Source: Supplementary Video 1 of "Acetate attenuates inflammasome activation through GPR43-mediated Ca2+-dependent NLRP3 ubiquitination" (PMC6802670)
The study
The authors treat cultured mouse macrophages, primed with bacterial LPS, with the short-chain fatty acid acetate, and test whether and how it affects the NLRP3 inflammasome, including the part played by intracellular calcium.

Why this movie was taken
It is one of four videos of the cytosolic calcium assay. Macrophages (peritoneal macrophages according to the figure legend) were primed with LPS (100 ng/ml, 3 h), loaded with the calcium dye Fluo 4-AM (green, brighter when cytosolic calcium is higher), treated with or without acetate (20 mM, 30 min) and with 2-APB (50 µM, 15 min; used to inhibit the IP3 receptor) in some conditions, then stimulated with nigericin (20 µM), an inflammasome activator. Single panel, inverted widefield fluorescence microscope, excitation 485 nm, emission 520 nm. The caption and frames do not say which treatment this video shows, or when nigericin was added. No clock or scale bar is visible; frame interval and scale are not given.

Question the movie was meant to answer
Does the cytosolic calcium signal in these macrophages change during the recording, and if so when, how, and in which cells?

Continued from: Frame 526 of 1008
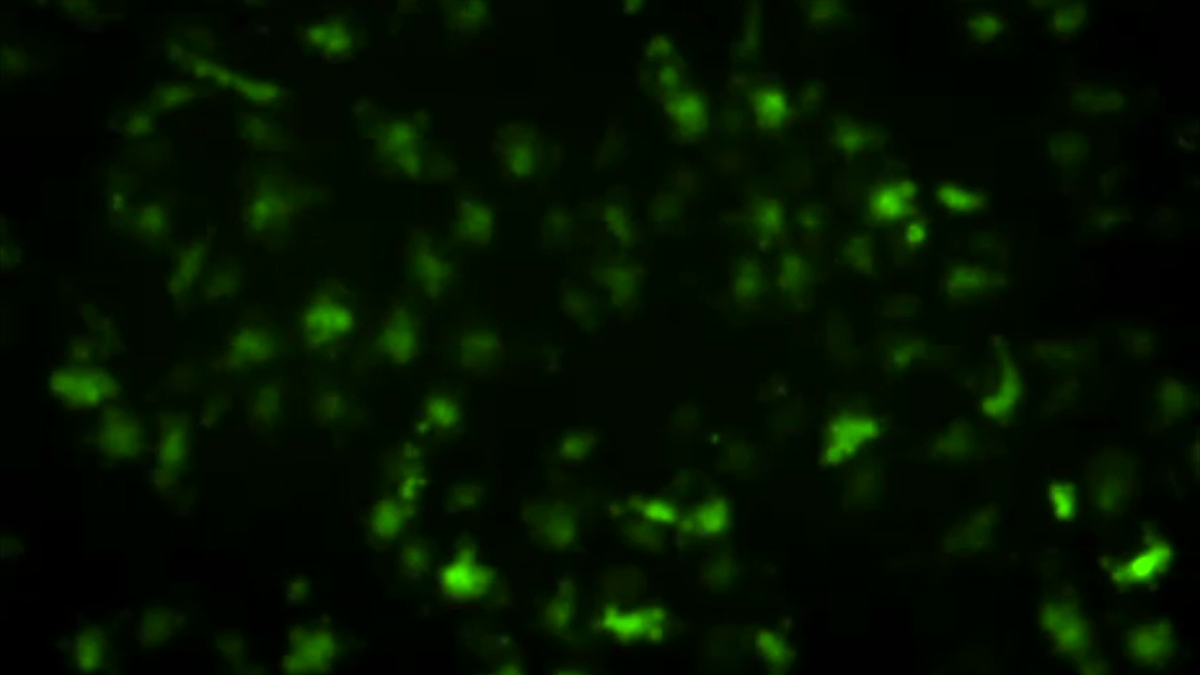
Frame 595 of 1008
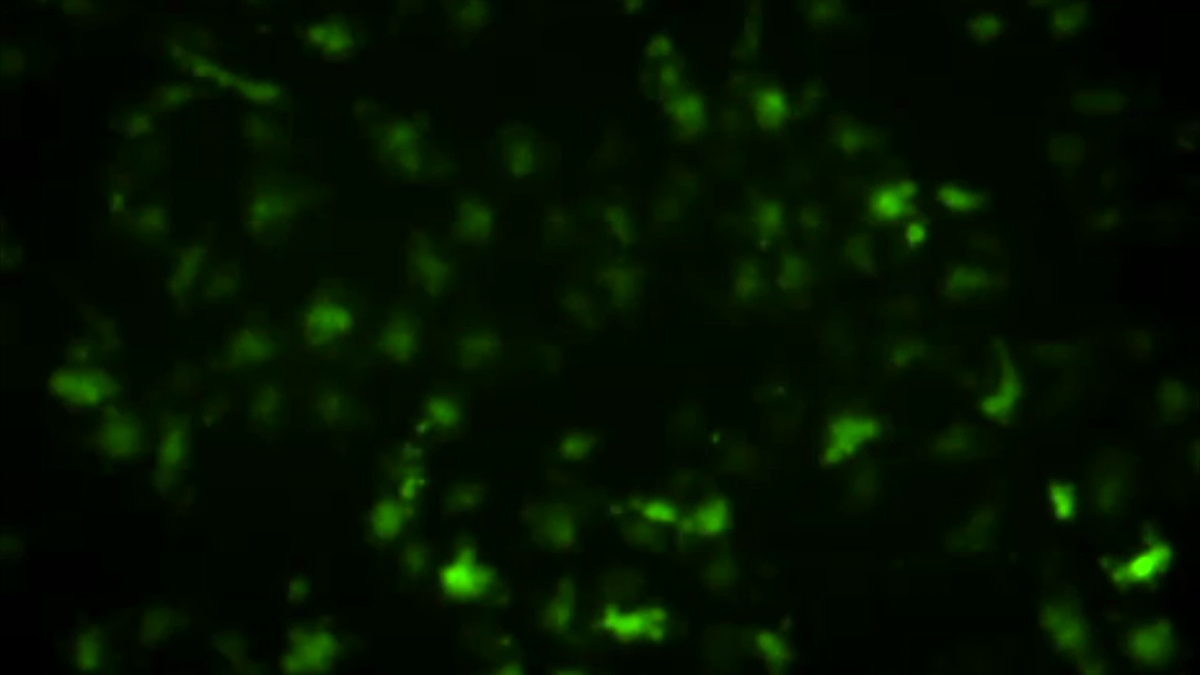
More than half of the macrophages now lie below their own pre-nigericin Fluo-4 level. This is the test that separates calcium clearance from dye loss: pumps should not take a cell far below resting calcium, whereas escape of the dye has no such floor. So most of the later fall probably reflects dye leaving, with acidification and some bleaching as lesser possibilities. The loss continues in this interval, clearest in the paired cells of the central cluster and in the large angular cell, which dims by about a sixth. The small round cell and the brightest compact cells hold their signal.

Their stability counts against bleaching as the main cause, because they receive the same light. Display saturation cannot rescue that explanation, because the retained cells are mostly below the display limit. The haze between cells is now plain, as dye released into calcium-rich medium would make it.

The loss accumulates without a cell-wide burst, no cell spikes or passes a wave to a neighbour, and outlines persist.

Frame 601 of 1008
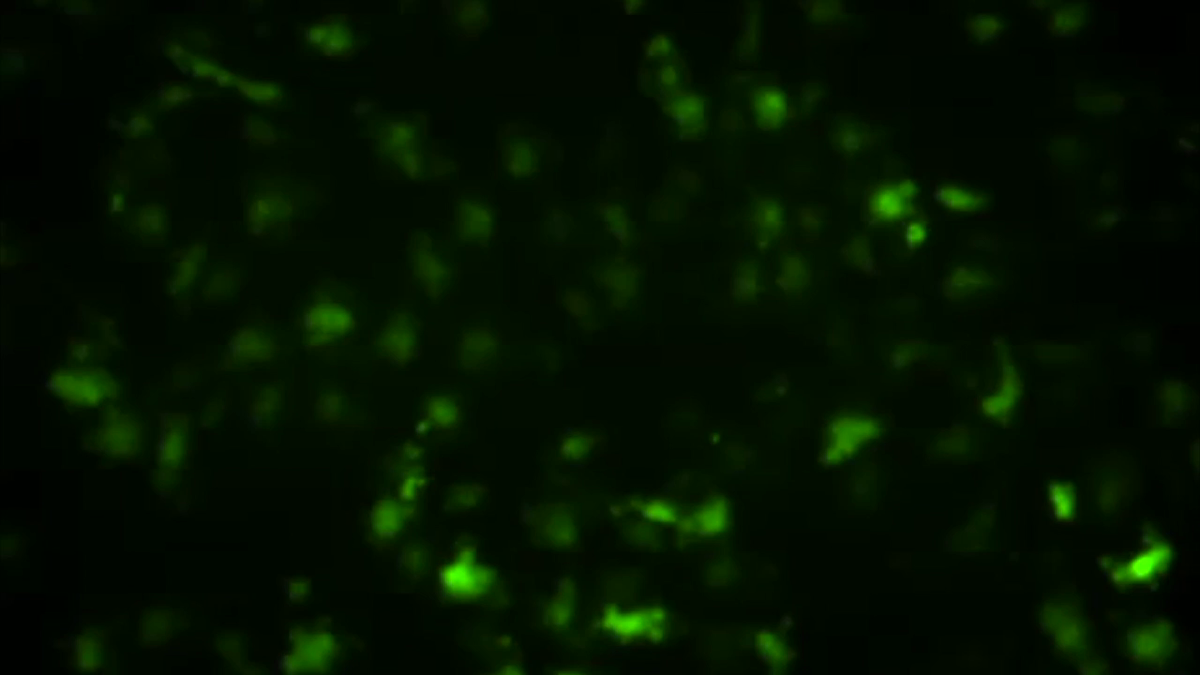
Most macrophages come out about 14% dimmer when the image is redrawn at the end of these six frames, while the brightest compact cells and the small round cell keep their Fluo-4 level. The large fading cell near the arc of elongated cells loses about a fifth, and the rounded cell nearby about a tenth. Texture softens too, but blurring alone would not lower so many cells while the background between them rises, so this is accumulated loss becoming visible rather than a new event.

The median cell is now near 0.7 of its pre-nigericin level. Below that baseline, Fluo-4 mainly reports how much dye is left, so the brightness of these cells no longer tracks cytosolic calcium reliably. A calcium rise in them could be muted, and its absence is weak evidence.

No cell brightens, spikes or passes a wave to a neighbour. Outlines and positions persist, so no cell visibly bursts, although slow leakage remains likely.

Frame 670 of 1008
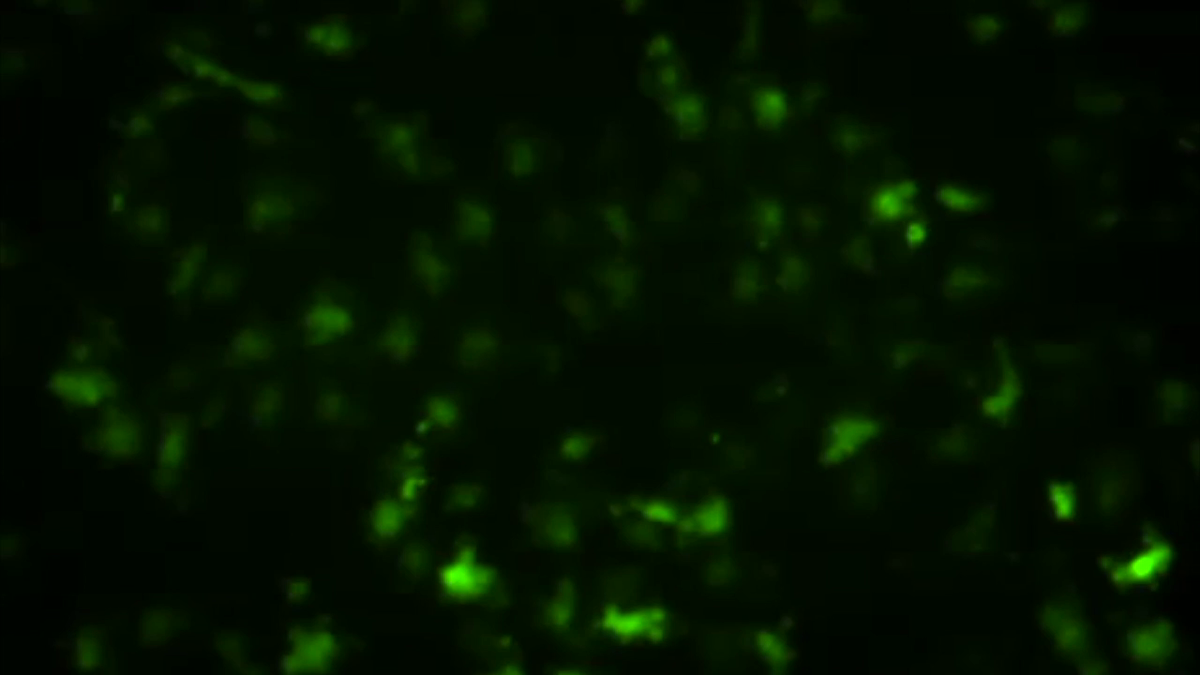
The macrophages split into cells that still lose Fluo-4 and cells that hold it. The large angular cell dims by about a sixth, the rounded bright cell by more than a tenth and the curved elongated cell by just under a tenth. The brightest compact cells and the small round cell keep their level. The dim central cells seem still, but the compressed movie updates faint areas little between full redraws, so their stillness cannot be read as a plateau.

Calcium entry balanced by pumps could explain steady cells, yet it cannot explain a field in which most cells already lie below their pre-nigericin level. Dye that stays in a minority of cells while leaking from the rest fits both groups. Adding ionomycin with calcium, then a chelator, would show how much responsive dye each cell still holds.

No cell spikes, passes a wave or ruptures, so with acetate present there is still no delayed calcium surge that this dye can show.

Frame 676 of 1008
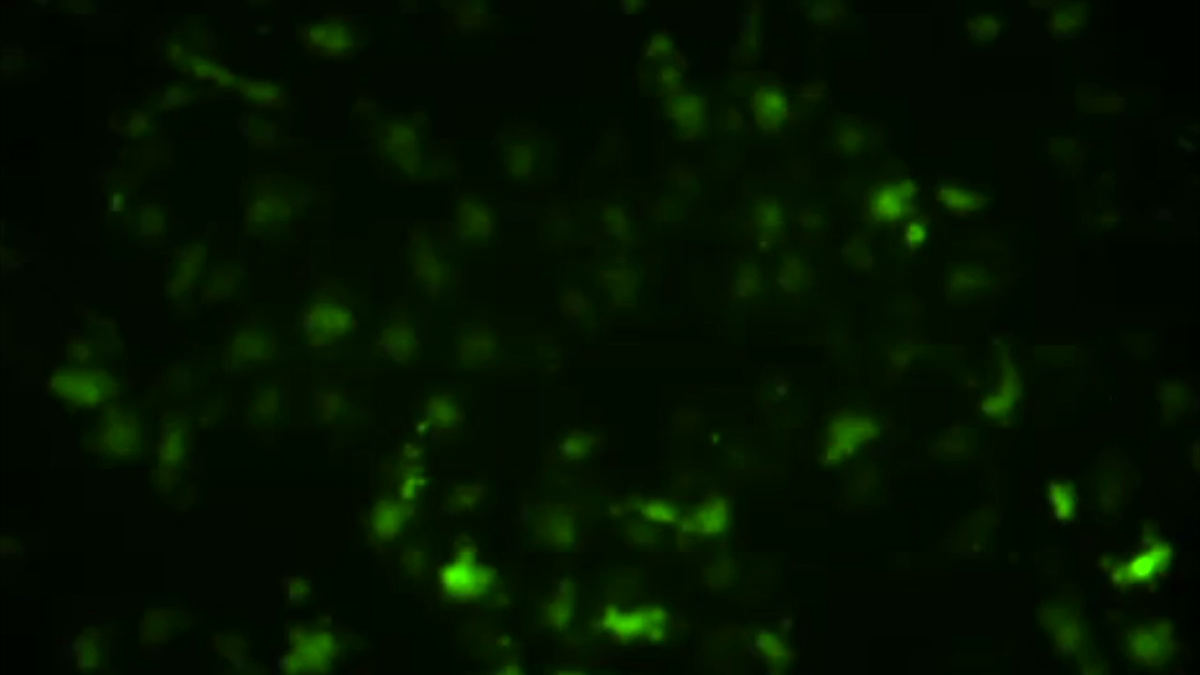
Most macrophages step down by about 13% in Fluo-4 signal as the image is redrawn. The large fading cell near the arc of elongated cells and its dim neighbours weaken, the large angular cell drops by about a tenth, and even the brightest compact cells lose a trace. The small round cell alone looks essentially fixed. The dim cells therefore had not stopped losing signal while they looked still; their loss was simply not being drawn.

So calcium entry and removal have not visibly come into balance in most cells. The continued fall, well below the pre-nigericin level and with a haze between cells, is best explained by Fluo-4 leaving the cytosol, through export or small membrane pores, with acidification as a possible addition. Which route operates cannot be seen here.

No cell brightens, passes a wave to a neighbour or abruptly empties of dye, so there is still no late calcium surge or visible rupture.

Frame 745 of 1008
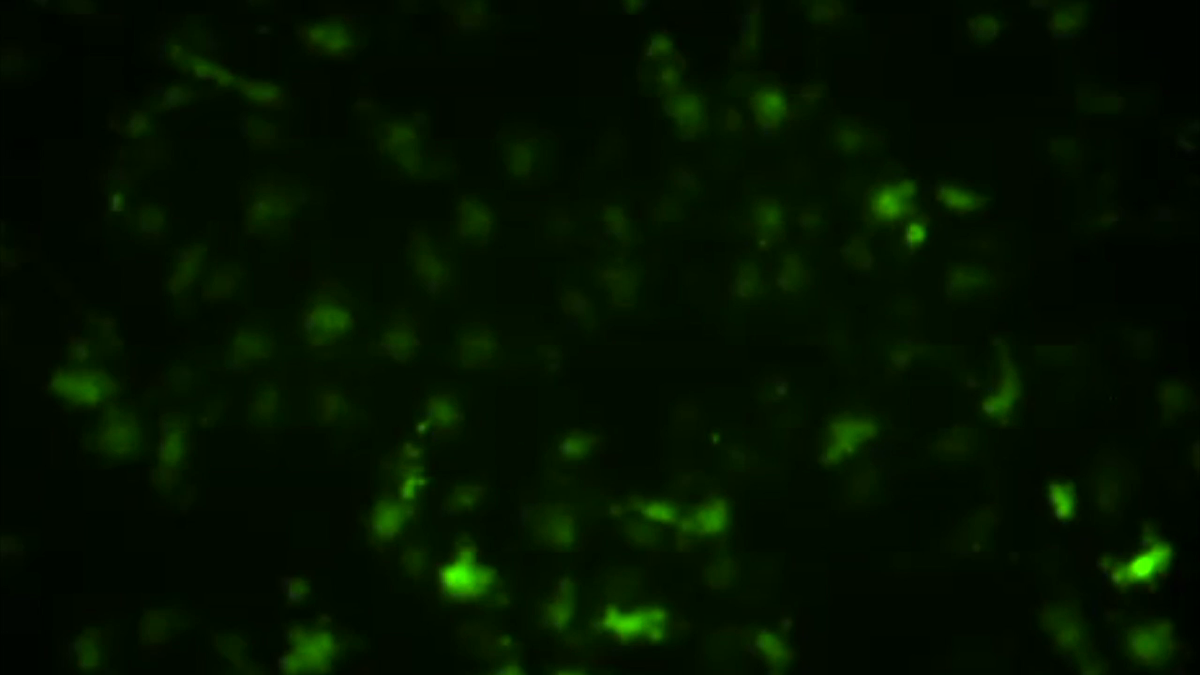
Only a few macrophages truly hold their Fluo-4 signal: the small round cell and the brightest compact cells, which stay within about a percent or two. The large angular cell and a bright rounded cell each lose around an eighth, the bright cell beside the small round one loses just under a tenth, and the curved elongated cell fades slightly. The dim central cells look unchanged, but faint areas are hardly updated between redraws, so that says little.

A cell that keeps its dye under the same light shows that illumination alone does not bleach Fluo-4 away. The holders may have intact membranes with calcium still above rest, or they may carry dye that is bound or trapped, as in a dead or dying cell; a stable uncalibrated signal cannot tell which. The majority, already below their pre-nigericin level, are not simply back at resting calcium.

No cell shows a late surge, wave or abrupt dye loss. Inflammasome assembly without rupture would be invisible to this dye.

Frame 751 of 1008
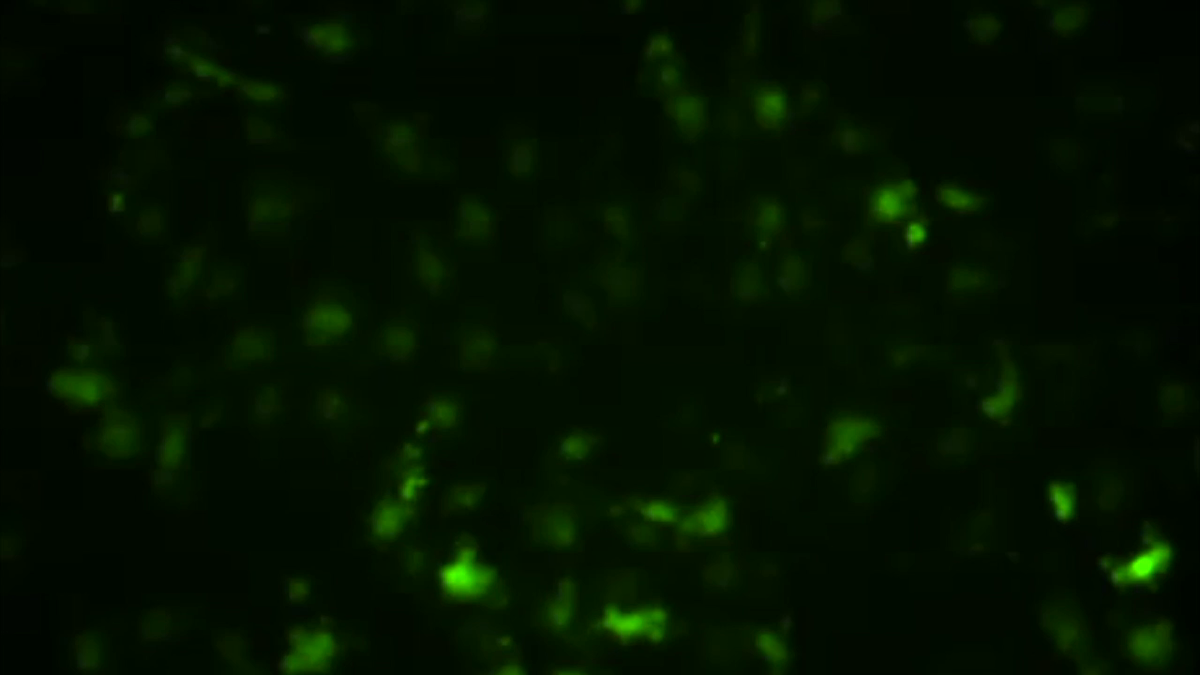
Most macrophages step down by about 14% in Fluo-4 signal at this redraw, leaving the median cell at about half its pre-nigericin level. Dim cells, including the paired central ones, and the large angular cell all weaken. The brightest compact cells lose only 2 to 3%, and the small round cell holds. The softer texture of the angular cell comes from the redraw and is not evidence of a shape change.

Of the two readings of these steps, blurring alone or a slow decline shown only at redraws, the second is right: the losses add up, are not recovered afterwards and spare particular cells. The haze between cells has grown over the same period. The decline is therefore continuous in most macrophages, probably as dye leaks or is exported, and a true plateau is confined to a small minority.

No cell spikes, passes a wave or abruptly empties of dye, so neither a late calcium surge nor frank rupture is visible.

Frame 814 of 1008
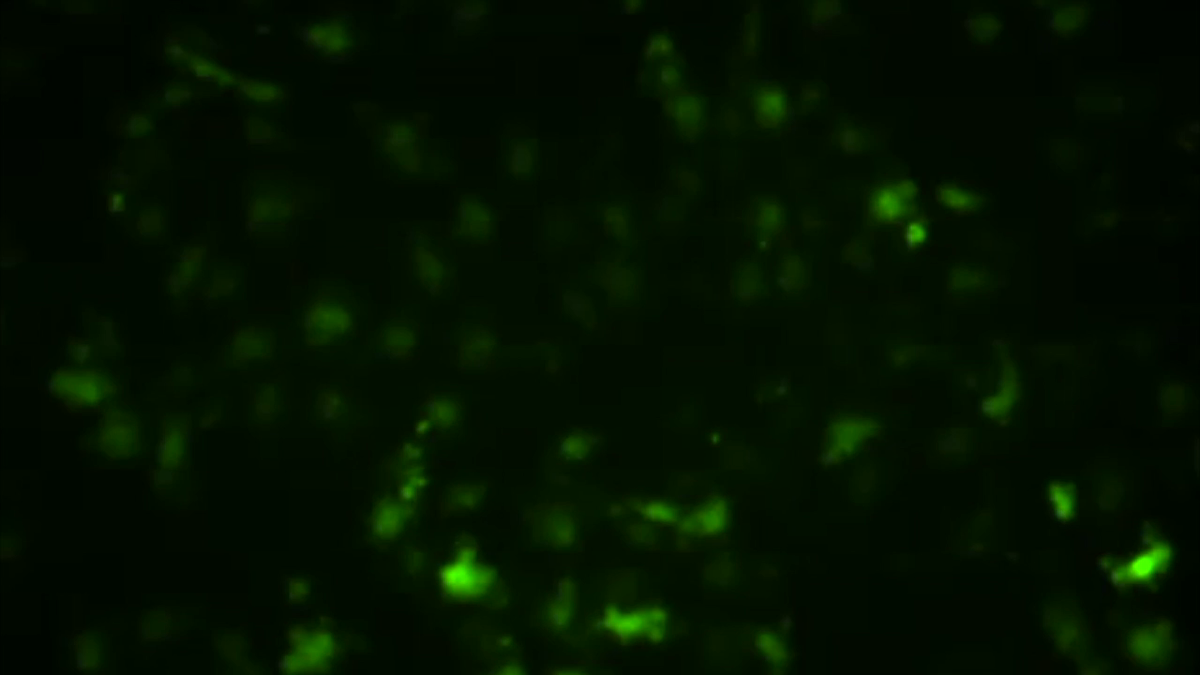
The macrophages show no calcium rise through this interval. The small round cell holds its Fluo-4 level and the brightest compact cells lose at most a percent or two, while the large angular cell and the bright cell near the small round one dim by several percent. The dim central cells look fixed, but this stretch falls between redraws, when faint areas are barely updated, so most of the field is uninformative here.

The steadiness should not be read as proof of sealed membranes. Calcium outside a cell is roughly ten-thousand-fold higher than in its cytosol, so a large pore should brighten Fluo-4 before the dye escapes; but these cells already brightened after nigericin and then lost most of that signal while haze built up around them, which is the order leaky membranes could give. Transporter export after an ordinary calcium rise would give the same order. In pyroptotic macrophages, gasdermin permeability begins before lysis (PMC5682879), so intact outlines do not exclude pores. Whether acetate alters this cannot be judged from these frames.

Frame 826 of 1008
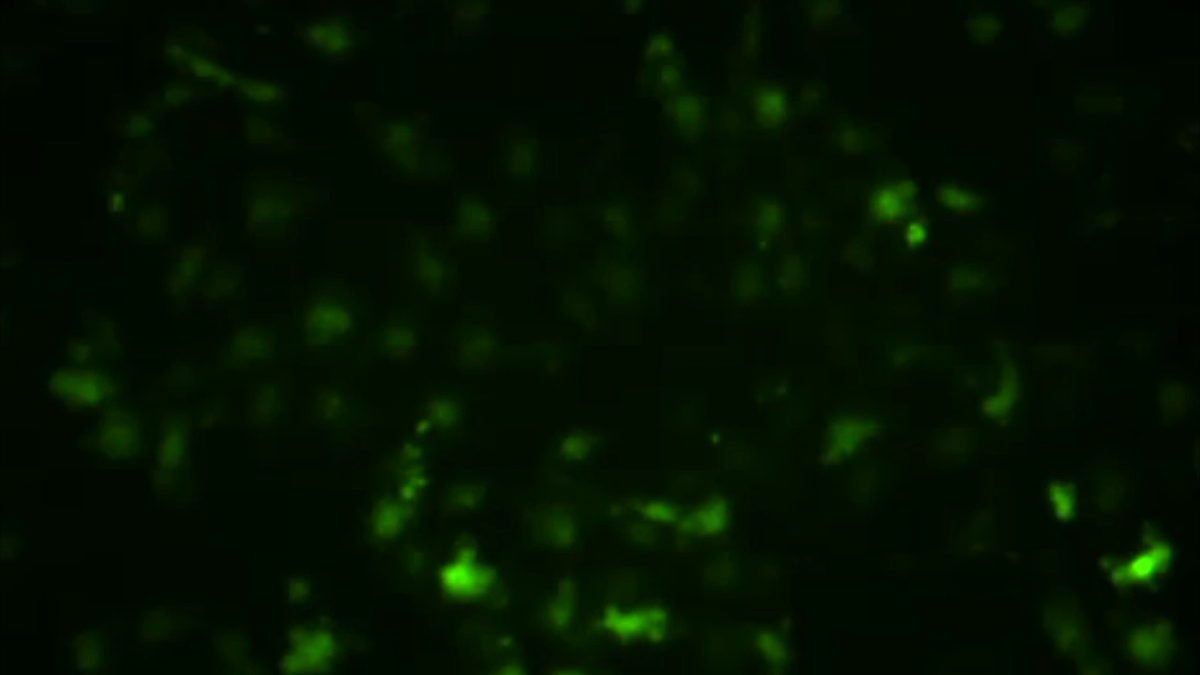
The macrophages look unchanged for almost all of these twelve frames; then the redraw at the end lowers most of them by about 12% in Fluo-4 signal. The large angular cell loses about a tenth and other bright cells about 5%. The brightest compact cells lose 1 or 2%, and the small round cell holds. The beaded patch keeps its place, with no sign of fragments moving or dispersing.

Stillness in the dim cells is not evidence against late calcium influx. They now hold so little signal that much of their dye has probably gone, and a rise could pass unseen. The bright, dye-retaining cells are the better witnesses, and they show no late rise. A minority of macrophages thus keeps both dye and a steady signal after nigericin while the majority continues to lose it, a difference between cells that a shared cause such as lamp drift cannot make.

No cell spikes or empties abruptly.

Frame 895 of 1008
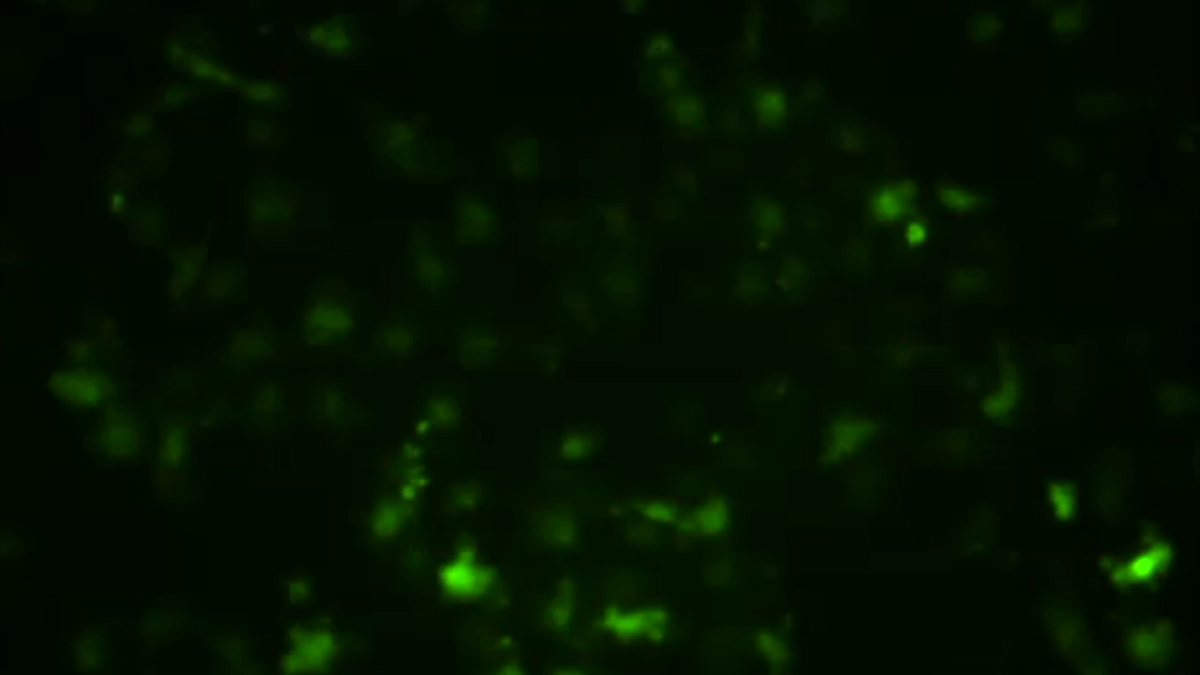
The macrophages show no calcium rise or wave. The small round cell and the brightest compact cells hold their Fluo-4 level, while the large angular cell and several other bright cells lose a little under a tenth. The dim central cells look flat, as they do between redraws, so nothing can be concluded about them.

Potassium loss could push calcium either way. In other macrophage work, potassium efflux supports sustained calcium entry after ATP (PMC5399176), and efflux through a potassium channel hyperpolarises the membrane and speeds store-operated entry (PMC11219040). Nigericin instead swaps potassium for protons without net charge, so running down the gradient should depolarise the cell and weaken that entry. An early rise followed by no late surge would fit such a change, but this is a guess, because the dye reports neither potassium nor voltage, and cells that have lost dye would hide a surge anyway. None of this depends on acetate, and a flat late signal does not rule out NLRP3 activation by potassium loss.

